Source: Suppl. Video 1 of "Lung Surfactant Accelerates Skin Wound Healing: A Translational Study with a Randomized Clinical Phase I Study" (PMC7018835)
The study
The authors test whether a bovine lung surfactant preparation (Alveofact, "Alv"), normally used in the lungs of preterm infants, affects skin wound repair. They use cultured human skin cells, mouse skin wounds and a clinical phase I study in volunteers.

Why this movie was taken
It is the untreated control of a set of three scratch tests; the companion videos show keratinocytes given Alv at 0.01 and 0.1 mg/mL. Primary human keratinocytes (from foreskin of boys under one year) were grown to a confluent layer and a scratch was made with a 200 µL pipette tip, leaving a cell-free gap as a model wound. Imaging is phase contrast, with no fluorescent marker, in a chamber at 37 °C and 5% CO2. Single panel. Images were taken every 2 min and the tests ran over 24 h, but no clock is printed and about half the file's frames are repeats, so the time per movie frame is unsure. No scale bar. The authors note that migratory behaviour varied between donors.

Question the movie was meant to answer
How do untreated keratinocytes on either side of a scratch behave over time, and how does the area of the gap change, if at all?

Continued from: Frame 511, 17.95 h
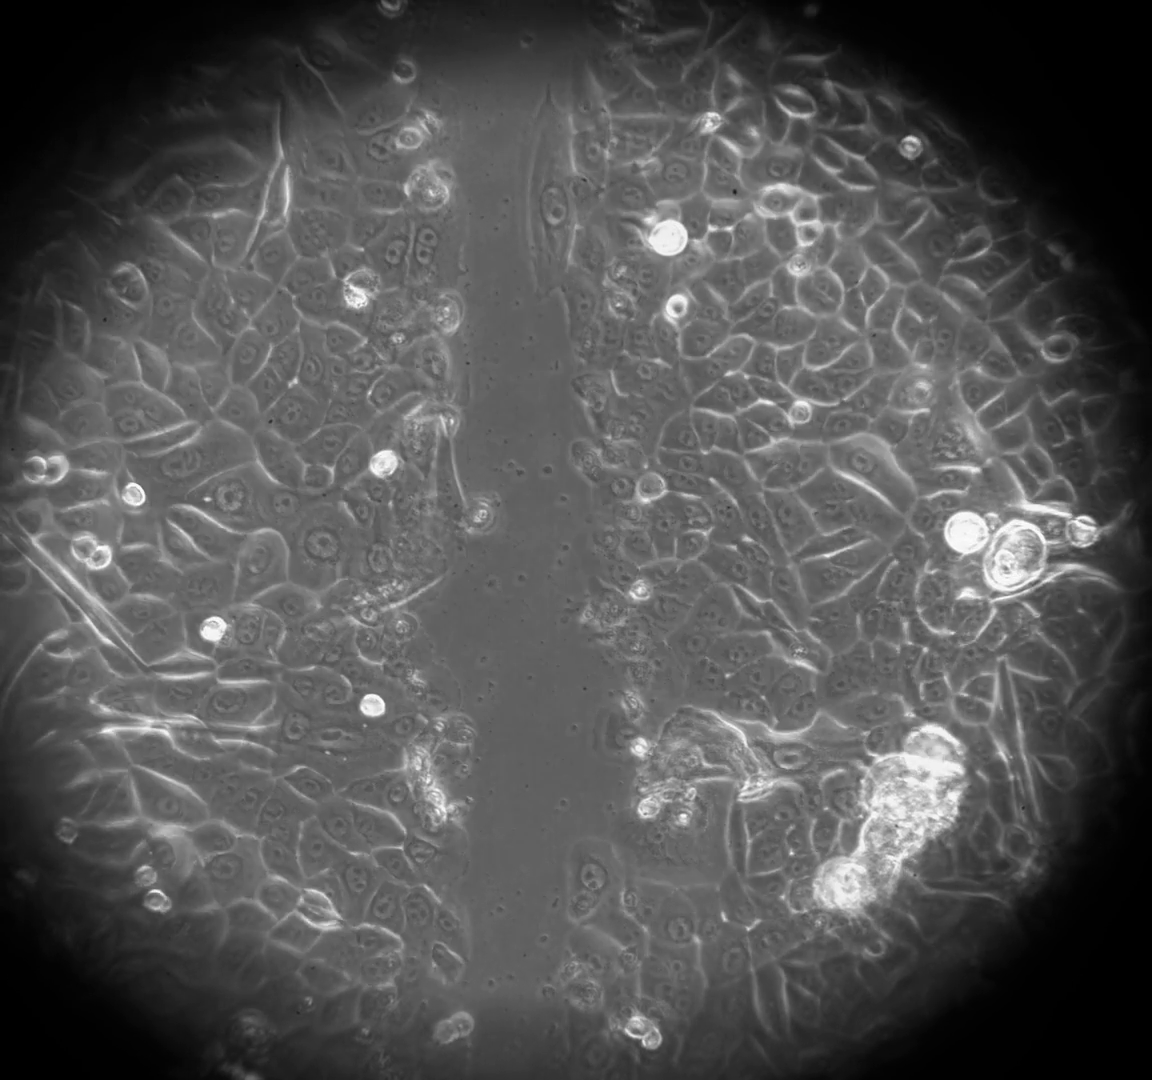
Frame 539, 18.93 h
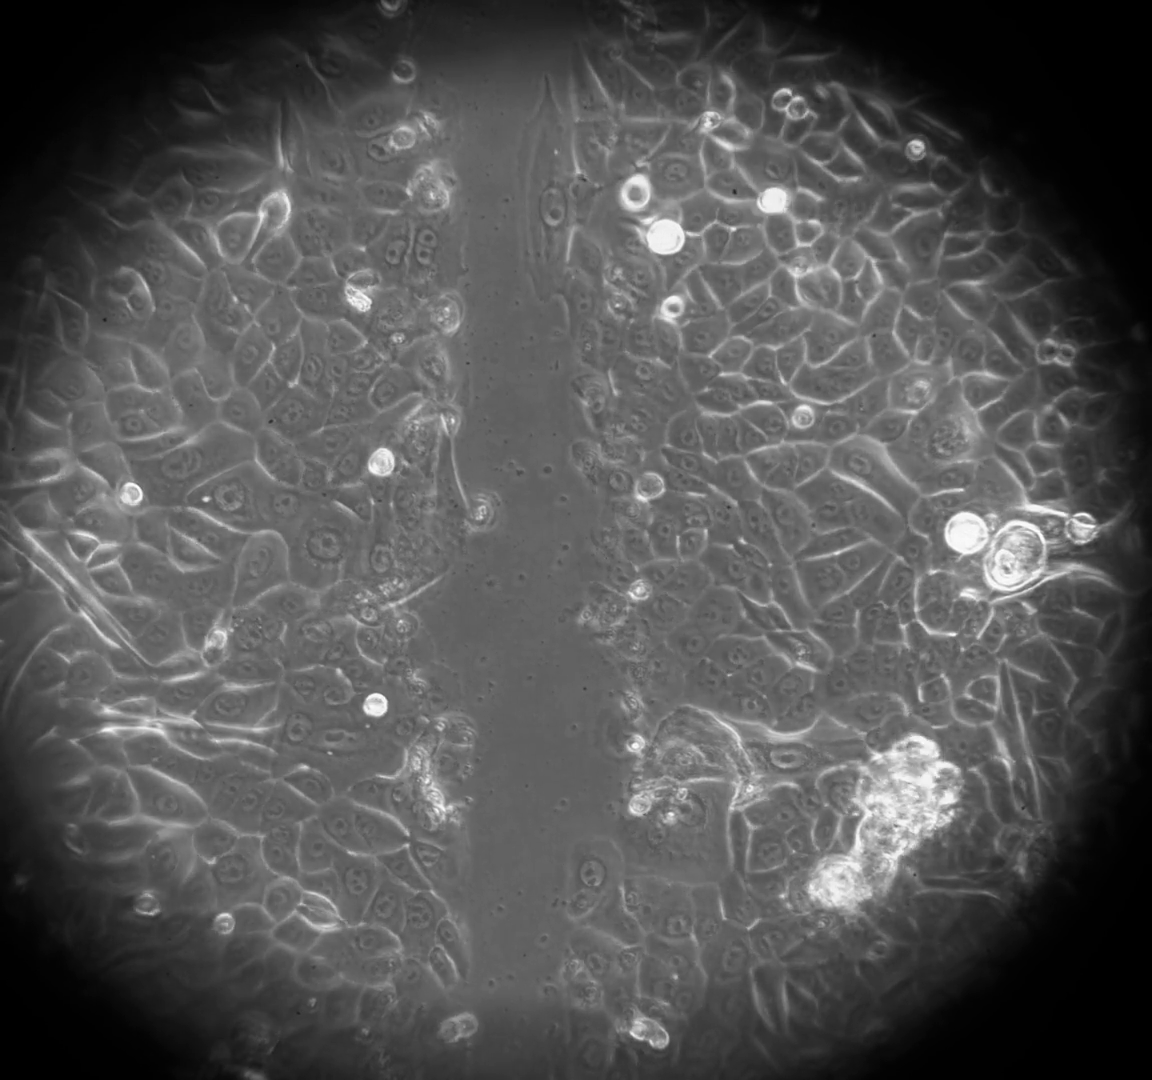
The sheet is running the full mitotic cycle behind the wound without closing it. Far behind one margin, both two-lobed pairs are still rounded at 18.1–18.2 h and settle into the mosaic by about 18.6 h, so those daughters have probably rebuilt their adhesions. Across the gap, two ring-like cells pinch into two lobes at about 18.65 h, as expected from actomyosin-driven cytokinesis.

New cells round up as others divide. One oval cell tightens into a ring by 18.44 h, then becomes compact and very bright, either in mitosis or detaching. A second rounds up close to the margin from about 18.44 h. On the other side, a spindle-shaped cell shortens into a bright, tailed body between 18.79 and 18.86 h; so fast a recoil suggests that adhesions at one end gave way under cortical tension.

The clump's smooth upper lobe breaks into several granular lobes, so degeneration or blebbing again competes with living contraction. The edge-lining cell, compact border cells and gap width hold, so adding cells behind the margin still does not move it.

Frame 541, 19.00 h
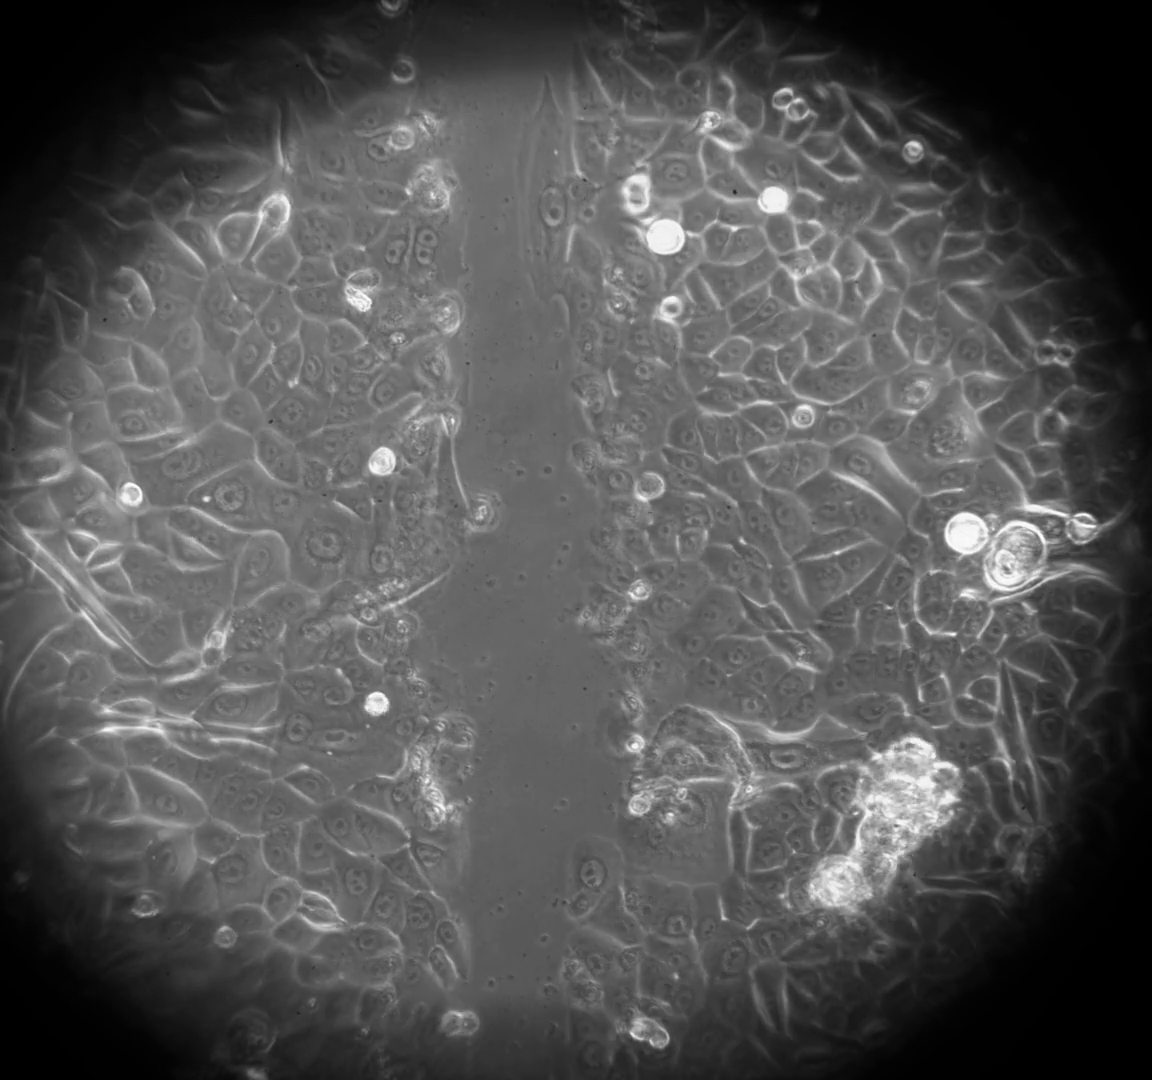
The sheet completes another step of cell division behind a stationary wound edge. A few rows back from one margin, beside a large bright sphere, a thick-rimmed, ring-like keratinocyte becomes two-lobed with a waist between the lobes. This fits an actomyosin ring starting to pinch a mitotic cell, so rounding in this cell was probably mitotic rather than a step toward detachment. The lobes are still joined and have not flattened, so separation is not yet shown. The adjacent solid sphere keeps its shape, again suggesting a loosely attached or dying cell.

The two-lobed pair farther back stays rounded, so those probable daughters have not yet re-spread. A smaller ring-like cell changes its outline slightly without cleaving, and the clump shifts only in its surface texture, too little to tell contraction from degeneration.

The edge-lining cell, the compact border cells and the isolated gap cell hold position. Mitosis therefore proceeds without measurable closure, though this interval is too short to judge slow migration.

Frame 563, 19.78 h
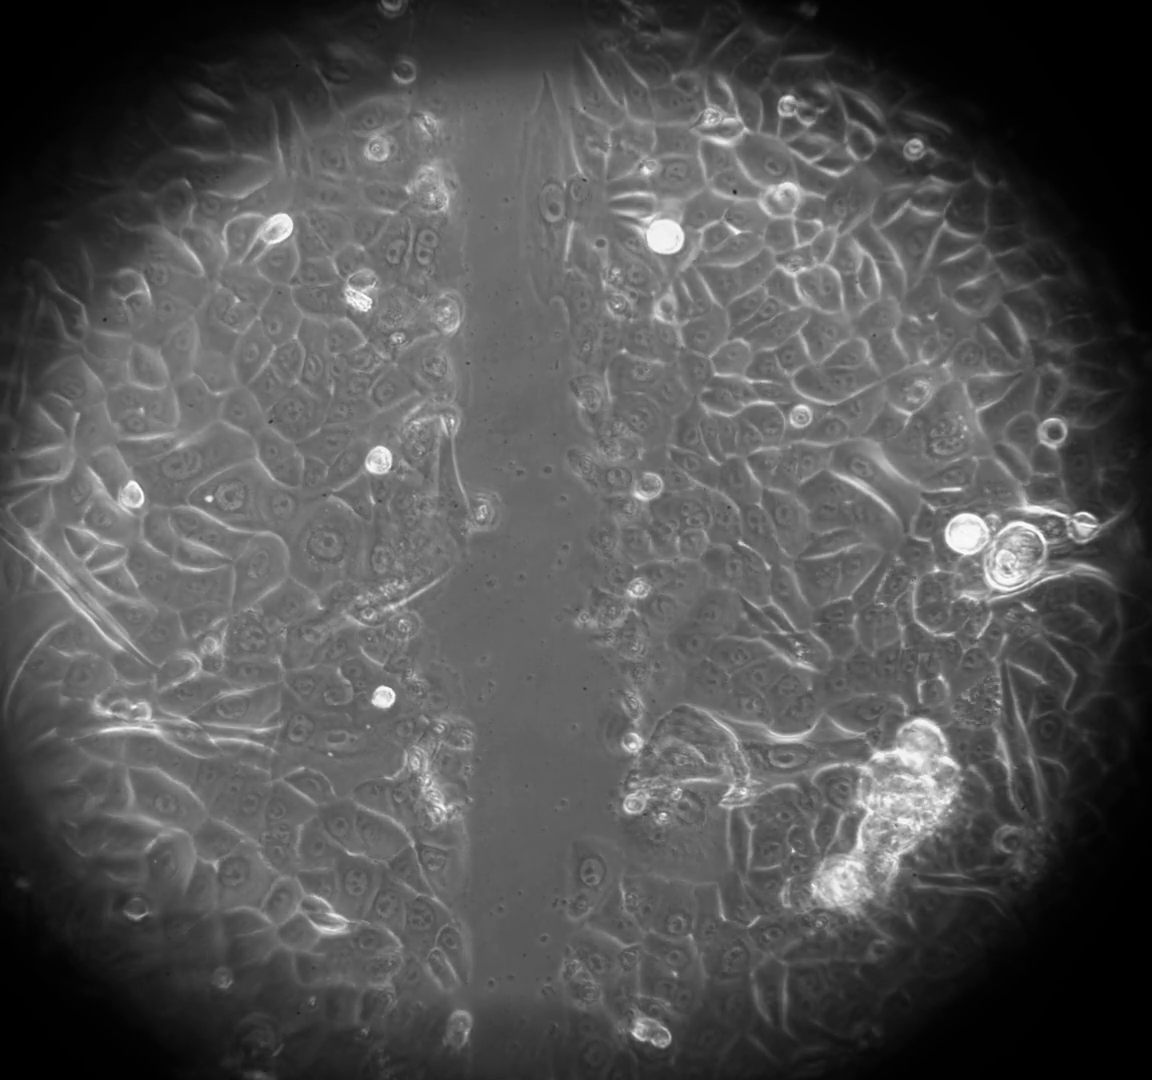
The sheet is returning divided cells to the monolayer, a step that takes only minutes once cleavage begins. The two-lobed keratinocyte beside the large bright sphere separates by 19.14 h, and by 19.25–19.39 h its daughters lie flat as narrow neighbours with bright borders between them. This confirms mitosis, and the daughters are probably rebuilding integrin and cadherin contacts. A far pair also flattens, and in another pair one daughter spreads before its sister. Meanwhile, a neighbour of one far pair rounds into a clean ring by 19.39 h, probably entering mitosis, but does not cleave.

A compact, very bright cell gradually dims and broadens after 19.25 h without visible cleavage. It is therefore probably re-attaching, so brightness alone does not signal death. Across the gap, the tailed cell stretches out again by 19.35 h and then snaps into a bright teardrop between 19.64 and 19.71 h, as if one end had lost its grip a second time. Beside the clump, a flat cell becomes granular and bubbled from about 19.4 h, perhaps from stress. The clump regains a smooth upper lobe, so its latest breakup was also reversible.

Neither margin advances, so daughters are spreading within the sheet rather than into the wound.

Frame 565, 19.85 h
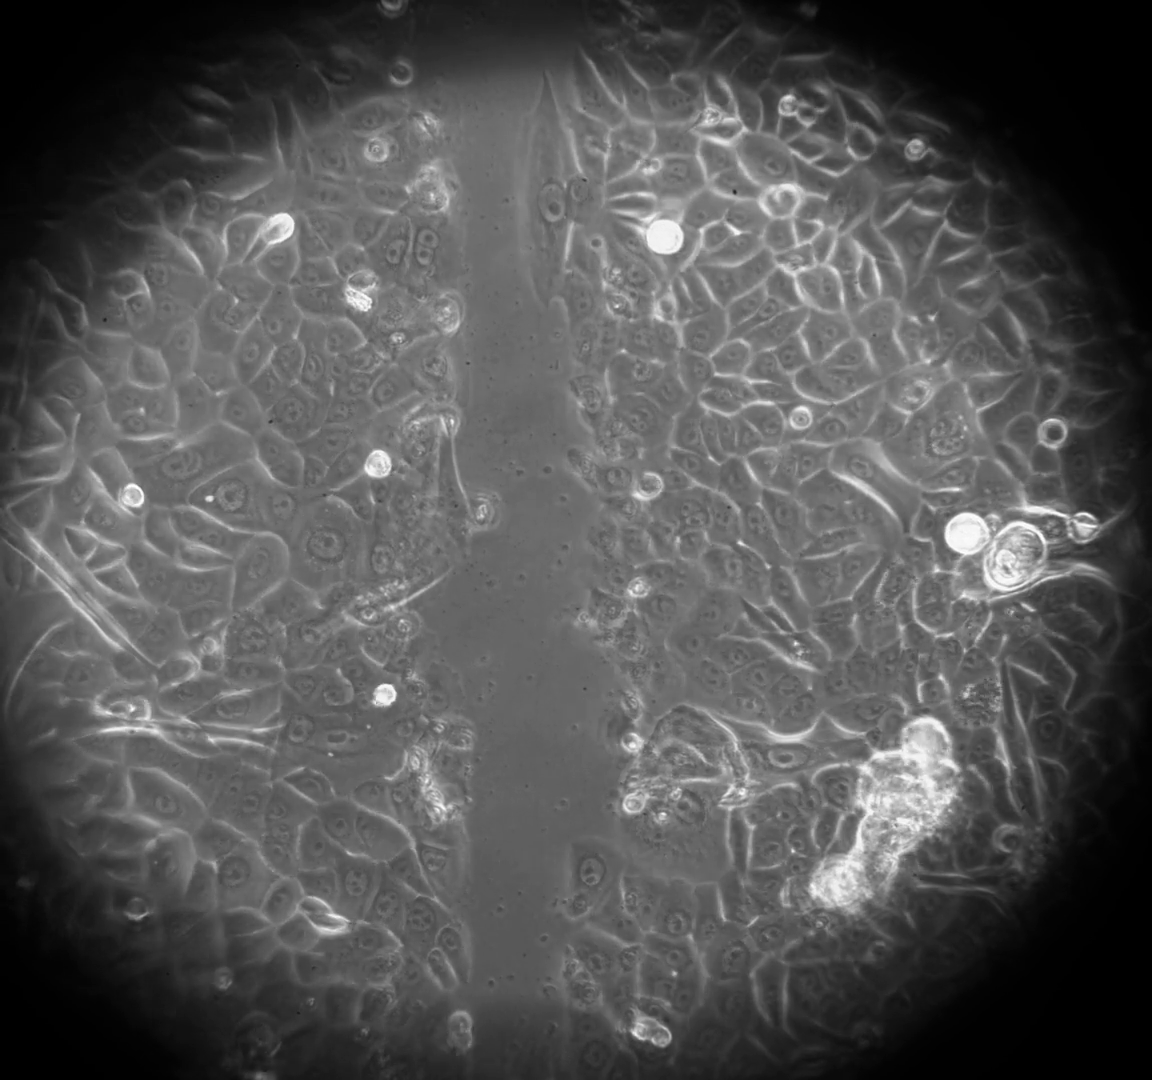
The sheet holds its margins over these few minutes while individual cells change shape. Both edges, the compact border cells and the isolated gap cell stay in place, so the wound has not measurably closed. The cell lining the narrowed end now appears as a clearer, tapered spindle along the wound, with its nucleus unmoved. This supports alignment with edge tension rather than crawling across, though a field-wide focus change sharpens many outlines at once.

The clump's smooth upper lobe rises and rounds slightly, probably through surface contraction or internal pressure, although swelling remains possible. Far behind the opposite margin, a small bright teardrop cell rounds into a ring, perhaps entering mitosis or loosening its adhesions. Other ring-like cells remain uncleaved, so no new division is evident. The interval is too short to rule out slow migration.

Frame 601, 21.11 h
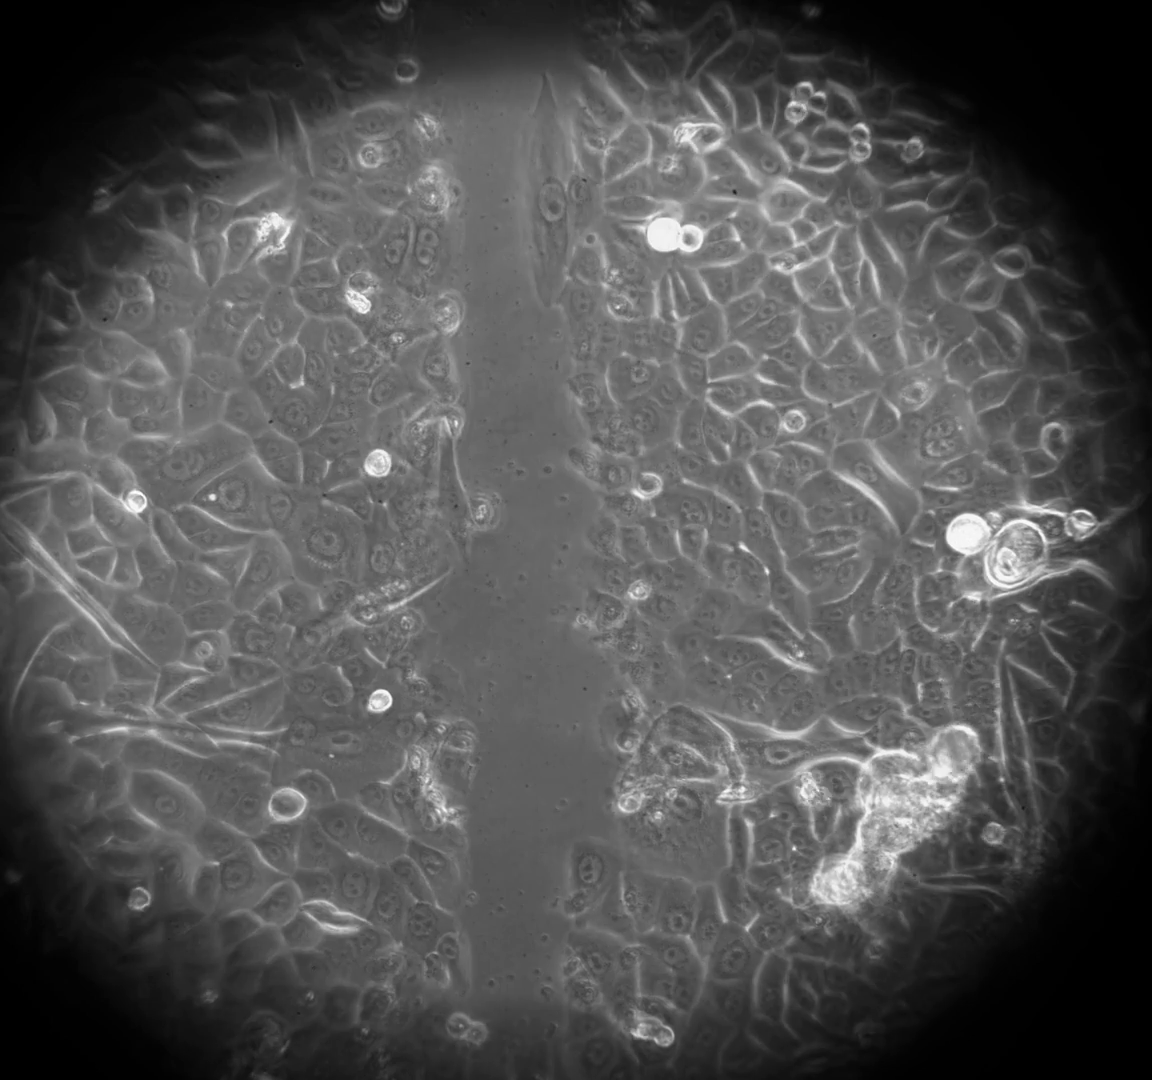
The sheet continues to divide behind stationary margins, and one rounded cell now looks more likely to be dying. Far behind one margin, the ring-like cell still uncleaved at 19.85 h is two-lobed by 20.06 h and partly flattened by 21.11 h, so its rounding was mitotic. In the same half, a polygonal cell rounds by about 20.27 h and is two-lobed by 20.69 h. Another rounds beside the large sphere, and one across the gap forms a clean ring by about 21.0 h. Both are possible mitotic entries, as neither has cleaved.

By contrast, the tailed teardrop collapses by 20.27 h into a ragged, granular body that never resolves into daughters, which fits blebbing or apoptosis better than division. Beside the clump, the flat cell that had bubbled since about 19.4 h looks smooth again by 20.7 h, so bubbling can be transient, while a different granular cell appears on the wound side of the clump. The clump's upper lobe swings away from the wound, probably through contraction or lost attachment.

The edge-lining spindle, compact border cells and isolated gap cell hold, so the new cells still do not measurably narrow the wound.

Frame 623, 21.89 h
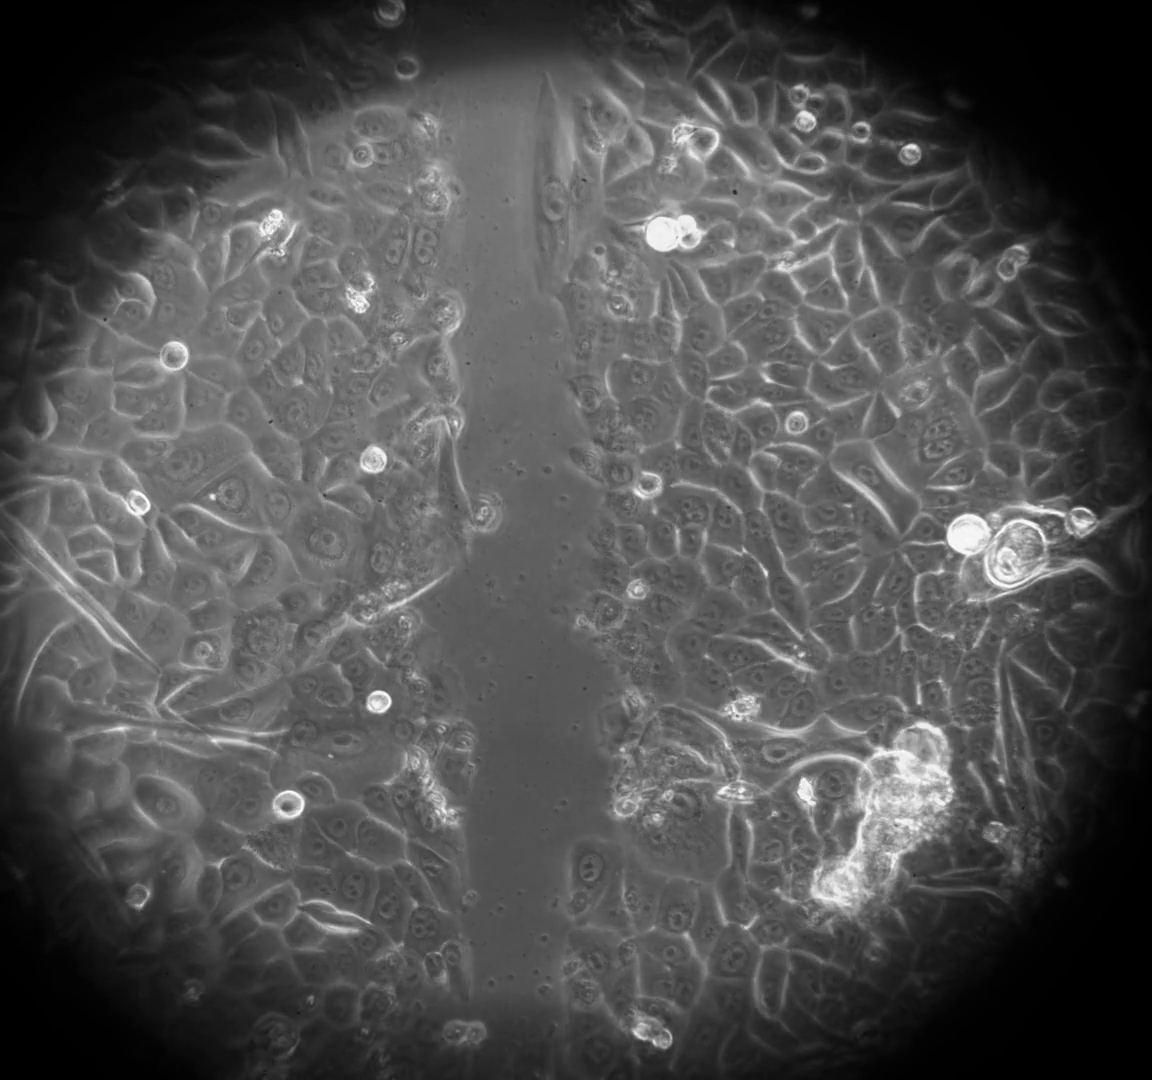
The sheet is still producing new cells behind fixed margins, while a few other cells probably die, so neither process closes the gap. The ring beside the large sphere becomes two-lobed by 21.50 h, which makes its earlier rounding look mitotic. Far behind the same margin, a cell that rounded by 21.36 h becomes two-lobed by 21.89 h, consistent with actomyosin-driven cleavage. Across the gap, a new cell rounds at about 21.64 h and becomes a clean ring, probably entering mitosis, while the ring that formed by about 21.0 h remains uncleaved.

Beside the clump, a flat part of the sheet abruptly breaks into granules and bubbles from about 21.6 h, which gather into a compact granular cluster. Nearer the clump, the granular cell that appeared around 20.7 h shrinks into a bright knot. Both suggest blebbing and apoptosis, though no death marker is present. The collapsed teardrop also breaks into smaller bodies, strengthening that reading.

The clump's upper lobe swings back toward the wound, so it is still movable. The edge-lining spindle, compact border cells and isolated gap cell hold their positions.

